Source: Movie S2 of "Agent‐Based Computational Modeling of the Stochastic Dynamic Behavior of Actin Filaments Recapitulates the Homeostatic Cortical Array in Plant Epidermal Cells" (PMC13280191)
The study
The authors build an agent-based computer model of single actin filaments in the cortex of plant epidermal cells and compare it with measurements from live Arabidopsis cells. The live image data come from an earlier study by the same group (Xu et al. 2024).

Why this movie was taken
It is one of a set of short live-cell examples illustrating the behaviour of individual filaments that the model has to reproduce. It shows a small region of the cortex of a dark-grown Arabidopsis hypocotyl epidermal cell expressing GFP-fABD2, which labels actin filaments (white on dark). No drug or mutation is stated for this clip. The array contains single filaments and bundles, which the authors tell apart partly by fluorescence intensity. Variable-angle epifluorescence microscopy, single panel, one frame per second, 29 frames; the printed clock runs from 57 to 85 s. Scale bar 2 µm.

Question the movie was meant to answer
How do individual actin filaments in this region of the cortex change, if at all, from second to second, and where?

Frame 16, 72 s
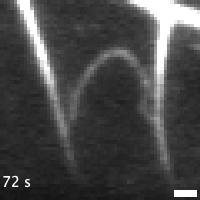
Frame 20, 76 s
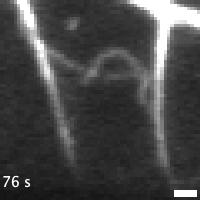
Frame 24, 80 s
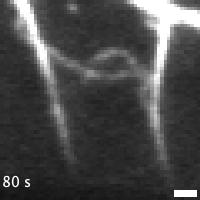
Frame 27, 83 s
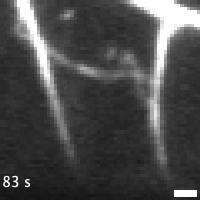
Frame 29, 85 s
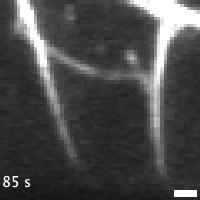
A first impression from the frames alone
The first filament breaks where the second strand crosses it, in the same one-second interval. Seen: the arch is continuous at 74 s. At 75 s its proximal limb is gone, and a strand from higher on the oblique cable reaches the arch just above the cut end. A bright spot marks the meeting point until about 80 s. The notes treat the timing as possible chance, but place coincides as well as time. Inference, three readings: (1) the second filament's arrival or crosslinking stressed the first and promoted severing; (2) the base, already clear of the cable at 72-74 s, swung up and was recaptured higher, since the new strand and the lost limb are both about 3-4 µm; (3) chance crossing. The short tail below the meeting point and the lingering signal at the old base argue against a pure swing. Reading 2 would mean a severing-and-birth pair can be mimicked by relocation of one filament, which matters for event counts used to calibrate a model.

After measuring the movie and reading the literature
Actin filament breaks as another crosses it
In one plant cell, an arched actin filament lost its lower third within the same second that a new filament grew across it, but about 1 µm from the crossing; across two recordings 2 of 4 new crossings had such a break, so a causal link is possible but untested.

Cause was not tested. That needs faster imaging and many unselected crossings; this dataset has four new contacts in two recordings, and two had a break within about a second.

At 74 s the arched filament is continuous between the two cables. At 75 s its lower three micrometres are nearly gone and a new strand from higher on the oblique cable crosses what remains. Along the traced arch, signal there falls from about 50 to 15-30 and then to about 12, while the rest of the arch and the background do not change. The loss is real and is not a focus shift or splice.

Two details of the first reading need correcting. The cut end lies about 1.2 µm below the crossing rather than at it. The bright spot up to 80 s is no brighter than two overlapping filaments would be.

Is it one filament relocating, or two events? Probably two. A patch on the path of the new strand is visible at 74 s, 5-6 standard deviations above earlier frames, while the limb is still at normal strength. The strand continues beyond the crossing from 75-76 s, and a short tail of arch remains below it. The patch could still be an unrelated mobile spot.

Did the arrival cause the break? In favour: the arch breaks again at 82 s, about 0.75 µm on the other side of the crossing, and the piece between the two breaks stays on the new strand, as if attached. In S3 a growing filament also reaches an older filament in the frame in which the older one breaks beside it. S6 is the mirror image of that recording, so this is one repeat.

Against: the older filament in S3 already looks slightly dim at the break site before contact; the other contact in each recording shows no prompt break; the arch also breaks away from the crossing at 83-84 s; five of seven marked breaks in S6 come after the arrival. At the published severing rate the joint coincidence has a chance of 2-3% if prespecified, which it was not. I hold coincidence at about 65% and promotion at about 23%.

The source paper shows only 59-64 s of this clip and, in passages read, says nothing of crossings; its model omits crosslinkers and motors, while noting they could raise severing. Crossover severing is established for plant microtubules, and constraint-enhanced cofilin severing in vitro. This is a lead worth counting across many cells, not a demonstrated mechanism.

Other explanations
(A) Chance coincidence, about 65%. At the published 0.008-0.014 breaks/µm/s, a 10.5 µm arch breaks 0.08-0.15 times per second, and a break within 1.2 µm of the crossing takes up about 23% of its length, so joint chance is about 2-3% for one prespecified event. It was not prespecified, and S6 was chosen to show severing. For: arch age near the stated 15-20 s lifetime, 2 of 4 contacts without prompt break. Against: one repeat. (B) Arrival or crosslinking promoted severing, about 23%; evidence in best_explanation. (C) The free base swung up and was recaptured higher on the cable, about 8%. For: lost length about 3.1 µm, new left piece about 3.6 µm, similar brightness, window total roughly unchanged 74-76 s (81.6, 89.4, 87.1). Against: patch before loss, tail below crossing, rightward extension. (D) Focus change, drift or splice, about 4%. Against: the rest of the arch and the background are unchanged in the same frames. Whether the detached piece dissolved or left the thin illuminated layer cannot be told at 1 frame/s.

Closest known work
Nearest opened: PMC10095862 (by keyword): in plant cortical arrays katanin severs crossing MICROTUBULES at crossovers, possibly using lattice deformation; same geometry, different polymer and enzyme, and there the crossing microtubule is cut, here the older, crossed actin filament. PMC10949937 (opened by keyword): in vitro, twist constraint raises cofilin severing up to 100-fold and constraint by crosslinkers is expected to promote it, though fascin bundling slows disassembly; same physical idea, no crossing in a cell. PMC13280191 (opened, source): same cells, severing rate, bending-dependent severing; no crossing-linked severing in the passages read. Listing only, not opened: PMC3545444 (myosin buckles and fragments membrane-bound actin in vitro) and PMC10111394 (review of actin bending). Left as new: only the two live-cell examples of a break beside a just-arrived actin filament. Xu 2024, Staiger 2009 and Cai 2014 were not available through the searches made, so prior mention there is not excluded.

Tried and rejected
Swing and recapture of the limb: disfavoured by patch before loss, tail and rightward extension. Total fluorescence as a discriminator: uninformative, since lost and gained lengths are similar. Bright spot as a crosslinker cluster or anchor: rejected for 75-80 s, explained by overlap; only the retained stub at 82-84 s suggests attachment. S3 and S6 as two repeats: rejected, same recording mirrored. First mirror test without rotation was inconclusive; the search with rotation settled it. Not run: a statistical test of break-to-crossing distance (four contacts, selected clips) and a shifted-path control for the 74 s patch.

